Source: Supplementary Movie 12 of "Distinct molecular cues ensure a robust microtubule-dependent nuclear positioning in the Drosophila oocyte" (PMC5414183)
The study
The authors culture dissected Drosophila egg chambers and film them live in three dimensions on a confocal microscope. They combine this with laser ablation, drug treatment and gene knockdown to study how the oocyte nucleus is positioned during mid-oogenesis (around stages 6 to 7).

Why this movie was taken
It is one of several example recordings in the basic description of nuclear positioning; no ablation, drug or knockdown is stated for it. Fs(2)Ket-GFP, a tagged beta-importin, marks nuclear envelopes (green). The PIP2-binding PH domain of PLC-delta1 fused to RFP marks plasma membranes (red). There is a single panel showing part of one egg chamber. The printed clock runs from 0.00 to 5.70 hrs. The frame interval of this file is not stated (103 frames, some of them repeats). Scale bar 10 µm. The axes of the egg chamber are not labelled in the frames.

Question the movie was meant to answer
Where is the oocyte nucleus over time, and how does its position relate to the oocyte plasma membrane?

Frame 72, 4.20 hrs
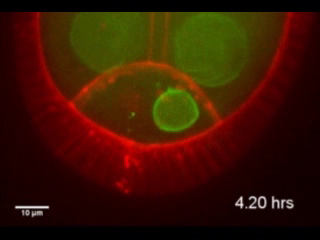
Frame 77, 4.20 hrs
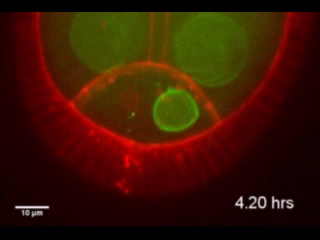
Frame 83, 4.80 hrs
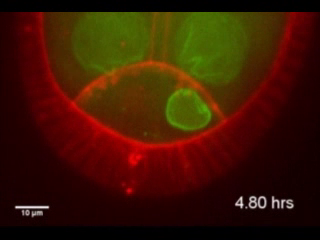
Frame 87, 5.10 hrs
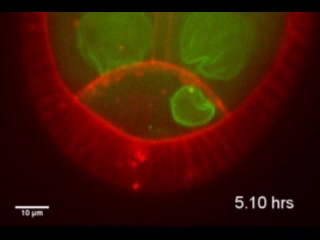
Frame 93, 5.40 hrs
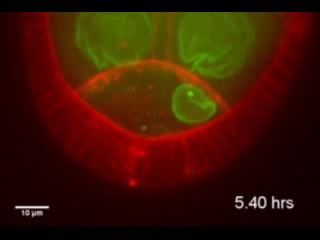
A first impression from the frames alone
Nurse-cell nuclear envelopes develop folds that fan out from a point facing the oocyte. From about 4.20 hrs one nurse-cell nucleus shows a fold line. By 4.80-5.70 hrs its Ket-GFP folds converge on a small area next to the oocyte's anterior membrane and spread across the nucleus. The second nucleus also becomes angular and creased toward the oocyte. General slackening should wrinkle the envelope without a common focus, so a convergent pattern suggests local traction or squeezing, perhaps cytoplasm drawn toward a ring canal, or actin or microtubules attached there. That cause is a guess. The creased nucleus nearer the arriving oocyte nucleus folds first and more strongly, but the other creases too, so the oocyte nucleus is unlikely to be the only cause. Late volume loss in culture, seen in a grazing section, is the main alternative.

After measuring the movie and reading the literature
Nurse-cell nuclei dent and crease toward the oocyte
In cultured fly egg chambers, helper-cell nuclei beside the egg dent and crease; in the one movie where outlines could be fitted, both measured nuclei deformed mainly on the side facing the egg, and the cause was not tested.

The proposed cause was not tested, and the proposed single focus of the folds failed its test. Against randomly rotated folds, no frame reached p<0.05; frame 103 gave p=0.82 in the right nucleus. The test also missed a fan visible by eye in Movie 9, so it cannot rule a focus out.

What is seen is narrower. In this movie both nurse-cell nuclei crease. In the right one, ridge signal on the oocyte-facing half rises from 3.3 to 8.5 between frames 70 and 103, and on the other half from 2.7 to 4.2; the left changes from 3.4 to 6.7 and from 2.5 to 3.2. Earlier grazing views of the same nuclei are smoother, so focus alone is a poor explanation. The left nucleus already carries a dent at 0.9-2.1 h, so deformation starts earlier than the first reader said.

All four other opened movies that show nurse nuclei have late dents or folds. Side bias was measured in only two of them. Movie 10 supports it: in 2 of 2 nuclei the oocyte-facing third deforms while the far third stays within 1.2 px RMS of a circle, and the deepest point faces the oocyte in 19 of 20 measurements. Dents reach about 3.2 um and the fitted radius does not fall. Yet the left dent fades and returns, and a line appears late on the right nucleus outside the scored sector. Movie 9 does not support it: ridge signal was higher in the upper half in 6 of 6 frames, though nuclear rims contaminate that measure.

I infer a local force or obstacle at the nurse cell-oocyte border (about 50%), followed by slackening in culture. An outline that may be a ring canal holds envelope signal in Movie 9 frame 91, but no marker confirms it. Movie 10 dents point inward and Movie 9 outward, so pushing and pulling are both open. The oocyte nucleus lies nearby when early dents form, so its influence is not excluded.

Nearest opened work, PMC12915960, places asymmetric ring-canal actin baskets at this border at stage 6-7; the dents and creases in nurse nuclei are what remains new, as description. PMC9340552 could not be opened. Source Figs 2 and 3 show such nuclei without comment; Figs 4-7 and supplementary figure images were not viewed. Freshly fixed chambers with a ring-canal marker would decide between local force and culture artefact.

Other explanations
1. Slackening from long culture or light, alone: about 25%. For: folding grows with time in the main movie and 4 of 4 others, the oocyte nucleus wrinkles too, Movie 8 folds are widespread. Against: far thirds stay near-circular and radius does not fall in Movie 10.
2. Contact compression against the anterior membrane: about 10%. For: dents face it. Against: a visible gap in Movie 10 section; other planes were not seen.
3. The oocyte nucleus or its centrosomes nearby: about 10%. I narrow my earlier rejection: dents precede its final arrival, but it lies close to the anterior membrane beneath the nurse nuclei when early dents appear in Movies 10 and 12. Late left-nucleus folds occur after it has moved to the other side.
4. Focus or grazing section alone: about 5%. Against: dents in equatorial rims and smooth earlier grazing views.
5. Ablation damage: no ablation is stated for Movies 10-12, so it cannot explain those; it may add to Movies 8-9.

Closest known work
Nearest opened: PMC12915960 (passages). Same: ring-canal actin baskets form at stage 6-7, asymmetric at nurse cell-oocyte borders, with ring-canal-attached arrays from stage 7; actin cables position nurse nuclei at stage 10B. Left as new: the dent and crease pattern on nurse envelopes during stages 6-7, as description only.
PMC8896832 (passages): cortical dynein moves microtubules through ring canals; no nurse-nucleus deformation in passages returned.
PMC5414183 (source, passages and Figs 1-3): oocyte-nucleus indentation only.
PMC9340552: not openable; its title on an asymmetric actin cable array that repositions nuclei makes it a possible unread precedent.
PMC13650492: abstract opening only, wrinkles in human epithelial nuclei.

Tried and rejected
Random-rotation focus test: negative and underpowered. Movie 9 half-nucleus ridge comparison: against oocyte-side bias in 6 of 6 frames, with rims included. Threshold segmentation of nuclear area in Movie 12: unusable, clipped and section-dependent. First ridge script failed on a library version. Final arrival of the oocyte nucleus as trigger: disfavoured by timing, but its earlier proximity is not excluded. Six searches returned no report of this.

